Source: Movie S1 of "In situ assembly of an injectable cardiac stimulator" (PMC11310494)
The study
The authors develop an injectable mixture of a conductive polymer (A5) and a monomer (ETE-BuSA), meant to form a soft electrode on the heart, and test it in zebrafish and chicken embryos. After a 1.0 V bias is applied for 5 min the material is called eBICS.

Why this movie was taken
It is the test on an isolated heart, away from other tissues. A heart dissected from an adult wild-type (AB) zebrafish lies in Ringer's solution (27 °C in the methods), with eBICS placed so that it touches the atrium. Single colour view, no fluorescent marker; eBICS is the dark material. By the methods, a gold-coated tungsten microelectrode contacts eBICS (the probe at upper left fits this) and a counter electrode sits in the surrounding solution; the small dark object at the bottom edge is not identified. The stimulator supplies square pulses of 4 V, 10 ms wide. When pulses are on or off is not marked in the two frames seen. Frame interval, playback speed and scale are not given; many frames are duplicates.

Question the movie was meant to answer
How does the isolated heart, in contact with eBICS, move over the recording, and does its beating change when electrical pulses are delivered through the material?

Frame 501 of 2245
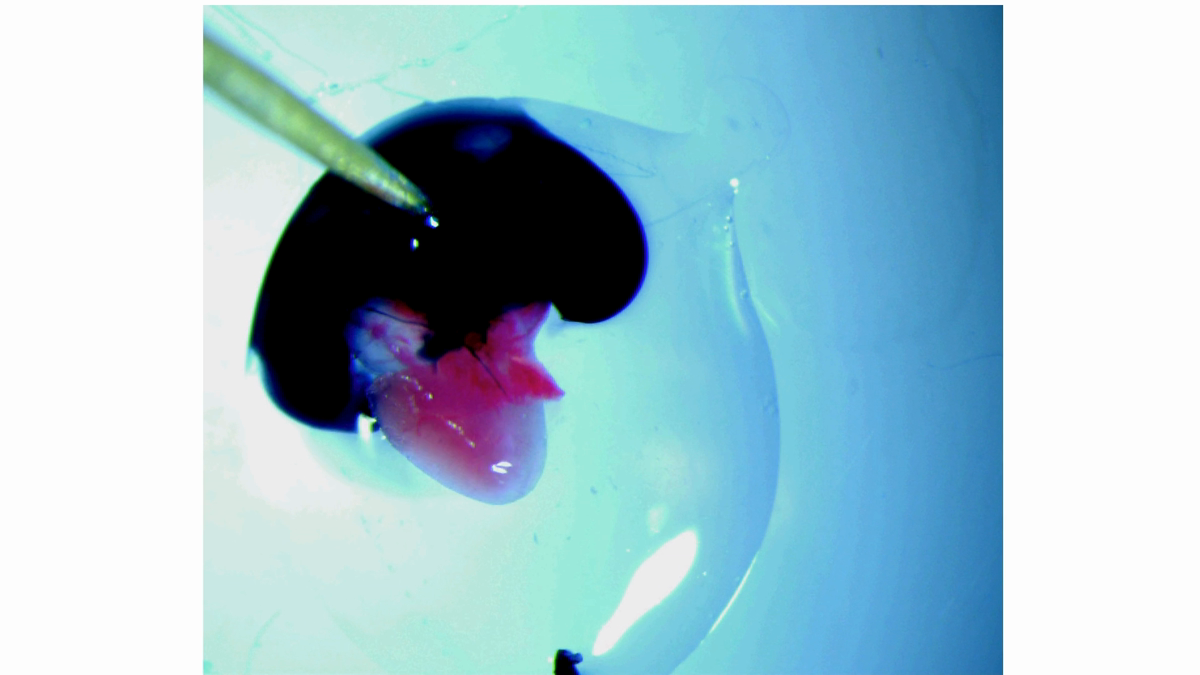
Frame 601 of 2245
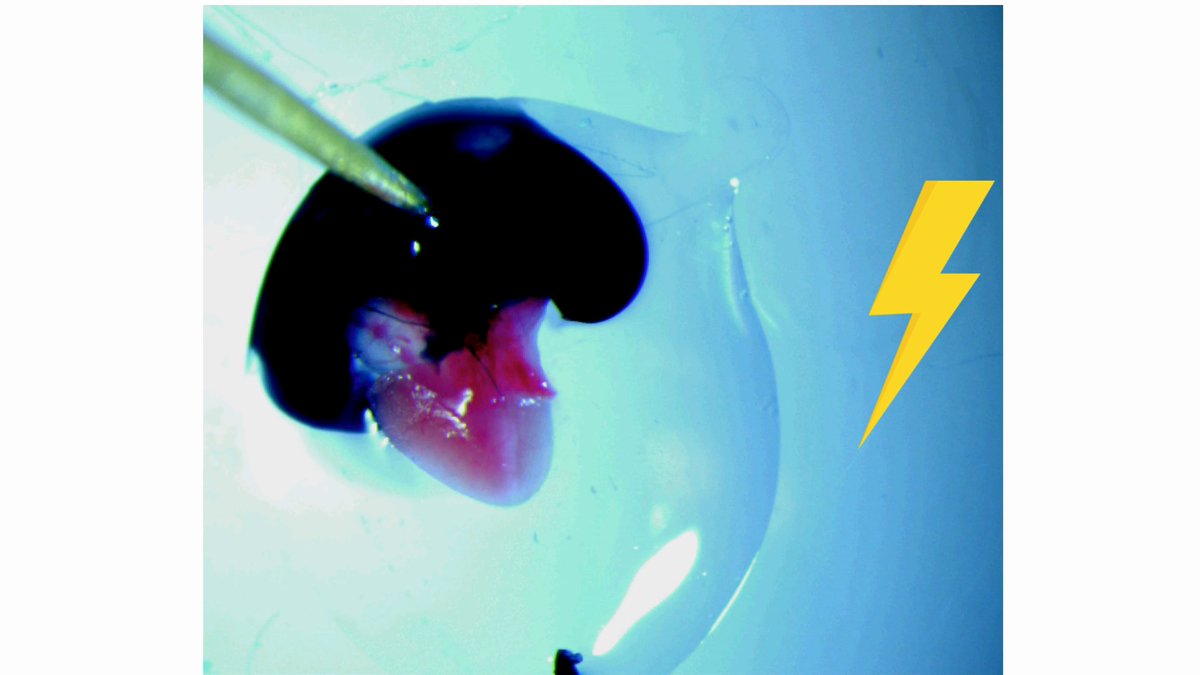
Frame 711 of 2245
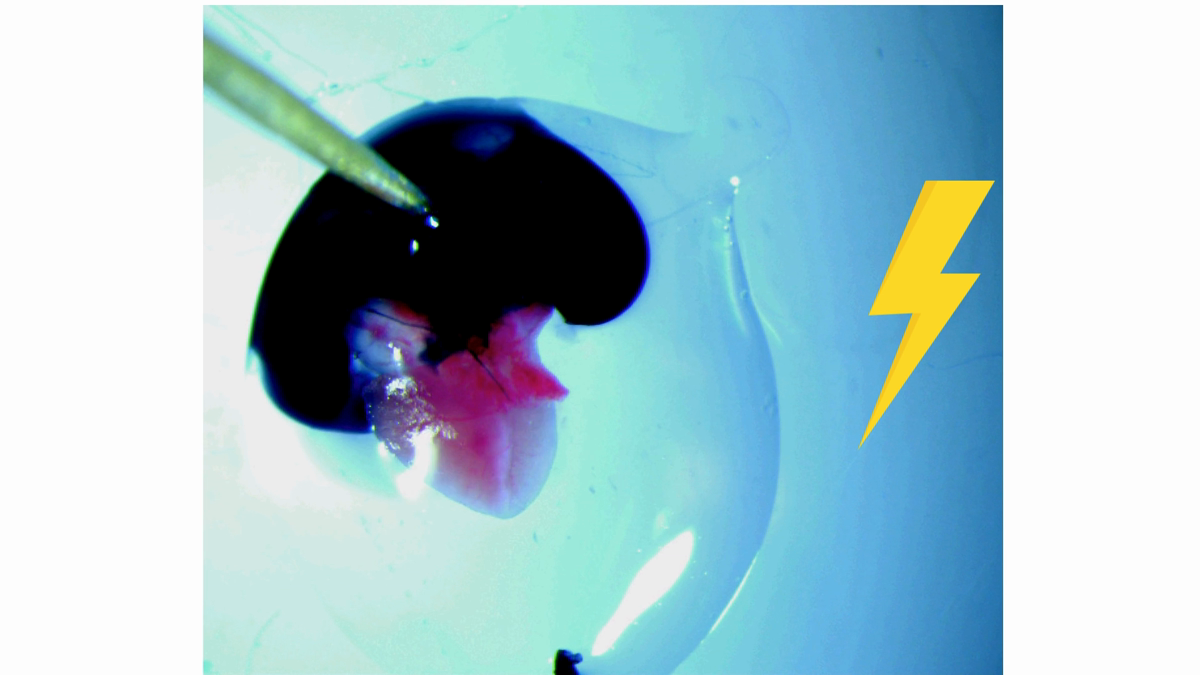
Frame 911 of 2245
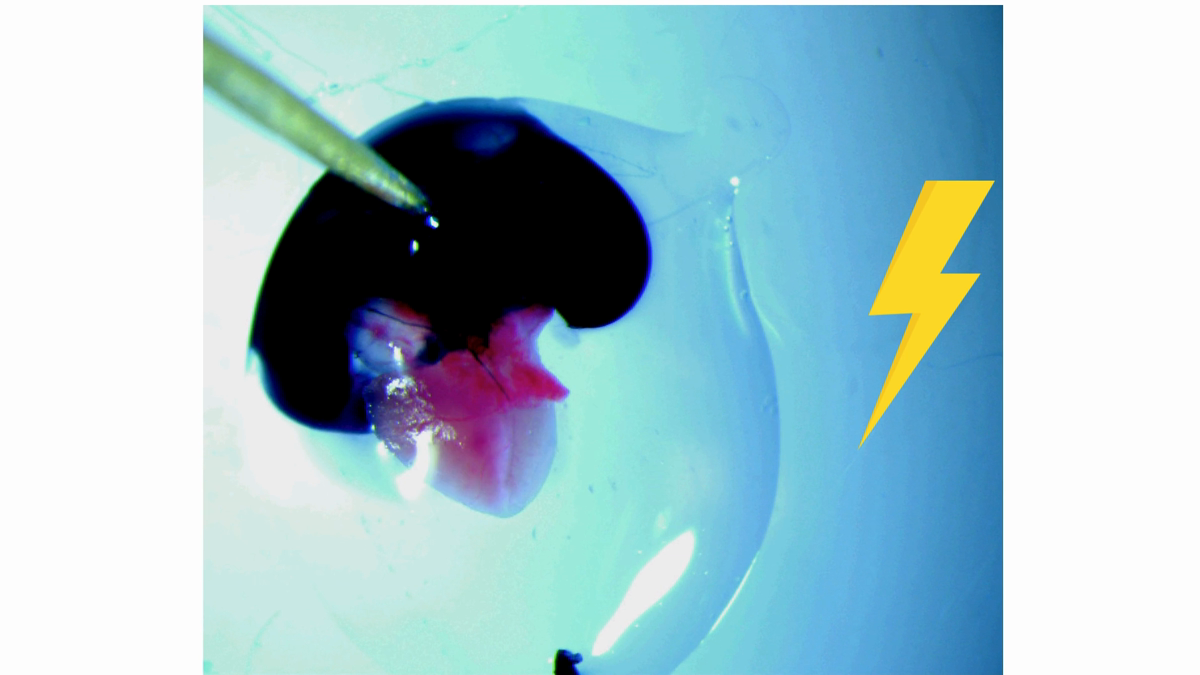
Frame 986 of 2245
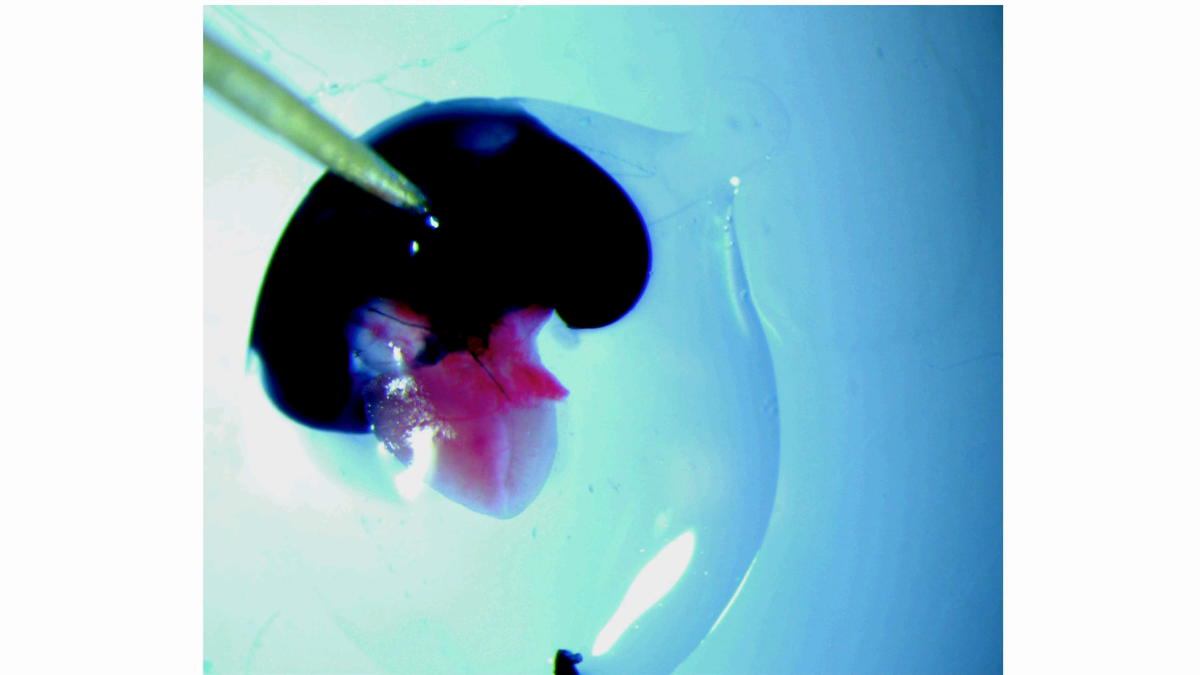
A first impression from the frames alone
The visible chamber order may change during pacing. Notes record atrial shortening over a slack ventricle in many spontaneous beats but never in the roughly two dozen stimulated ones. Atrial shortening is seen only with a shortened ventricle (649, 681, 721). Pacing of the touched atrium alone should keep atrium-first order. Inference: current may excite both chambers together, or the ventricle first with backward conduction. Alternatively, a regular rhythm sampled at about two distinct images per beat can repeatedly miss one phase, and the true period could be nearer 10 frames than 14.

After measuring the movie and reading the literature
Pacing seems to hide the atrium-first step
In this one isolated fish heart the atrium is often caught squeezing ahead of the ventricle in unpaced beats, but never in 58 images taken during electrical pulses; the movie is too slow to prove whether the chambers then move together, in reverse order, or with a shorter delay.

The decisive test, the direction of time within a paced beat, could not be settled from this file. What is firm is narrower. In a heart beating from its own pacemaker the atrium shortens first. This heart shows it in 16 images from 57 unpaced beats, before and after the pulses: in 69, 97, 393 and 1041 the atrium is nearly or fully pulled in while the ventricle is about half way. During pacing 0 of 58 images show it, where 7 to 9 were expected. The first reader's observation stands, for one heart and one pacing train.

The movie gives one new image per 5.98 file frames. The paced rhythm can be rebuilt as a strobe, but it fits both 10.25 and 14.3 frames per beat, and these run the cycle in opposite directions. The first reader saw this danger.

I lean to 10.25, at about 50%. In that order the ventricle shortens abruptly and relaxes with a tail, as unpaced beats do, and images with a part-shortened ventricle and slack atrium match known relaxing images at r about 0.99. Then contraction starts with both chambers equally far along, in 6 of 6 images on that branch, whereas 15 of 15 unpaced onsets have the atrium ahead.

Several measurements go the other way. Those six images resemble relaxing images more than onset images, in 5 of 6 by whole heart and 6 of 6 by ventricle texture. The rate would be 3.4 times native, while the paper gives 2 over 0.8 Hz, or 2.5; the longer period gives 2.4. Contraction would last 5.3 frames, against 7 to 9 unpaced. The tail is small and not monotonic, and the atrial-tip trend is not significant. I therefore give ventricle-first 25%. Because the images fall on about 12 phases, an atrial lead below about 0.9 frame could also hide between them (17%).

The cause is untested. A 4 V, 10 ms pulse from a large polymer mass to a bath electrode could reach both chambers, and bath-field pulses are known to drive zebrafish ventricles. Low-current pacing at 2 Hz leaves a measurable delay in other hearts.

The passages read and Fig. 3 address rate only. Fig. S14, an ECG of an excised heart, could not be opened. The chicken movies could not test it. A full-rate recording with a pulse marker, at two voltages, would settle it.

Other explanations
Ventricle first, atrium second (14.3-frame period), about 25%. For: rate ratio 2.4 against the paper's 2.5; contraction length nearer native; the template result for the six branch images. Against: slow creep before contraction, joint release within about one frame, and rising images that resemble known relaxing ones at r 0.99.
Atrium first with a shorter lead, about 17%. For: eBICS touches the atrium; a lead shorter than about 0.9 frame could sit between the sampled phases, against a mean of about 1.7 unpaced. Against: faster rates ordinarily lengthen conduction (established knowledge).
Sampling or blur alone, about 8%. For: near-locked sampling, ghosted images. Against: expected 7-9 atrium-ahead images, 0 seen; blurred unpaced onsets still show the atrium ahead.
Atrium only dragged by the ventricle: unlikely; 649 shows the edge shift and bright spots of true atrial shortening.

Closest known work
Nearest opened: PMC6177000 (passages). Isolated adult zebrafish hearts, most of the atrium removed, driven by field stimulation from two bath electrodes. Same: bath current drives the ventricle. Differs: no working atrium, no chamber order. 
PMC10969970 (passages): isolated adult zebrafish hearts paced at 2 Hz, same stimulator model, 2 ms, 20-100 microamp; atrioventricular delay measured, and 2:1 block in 13% of wild-type hearts on 2 Hz pacing. Same: paced isolated heart. Differs: conventional electrode, low current, delay present. 
Left as new, if real: loss of the visible atrium-first state, reversible, with an injected polymer electrode on the atrium, in one heart.
Not opened: PMC2430899, PMC4161048 (openings only) and clinical pacemaker reports.

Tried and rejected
Reading order from neighbouring paced images: they are about half a cycle apart and the two periods give opposite orders. Breaking the alias by uneven timing: images are evenly spaced and 725 is a near-copy. Apex edge sharpness: did not separate rising from relaxing images. Template match of the six branch images: came out against my reading (5 of 6, 6 of 6 nearer to relaxing), possibly because every onset template has a fully contracted atrium. Atrial-tip trend in paced beats: right sign, not significant. Marginal atrium-ahead hits from drift (985, 993, 1401, 1465) and one early partial (493) were excluded by requiring atrial fraction >0.5. Chicken movies: atrium not readable.

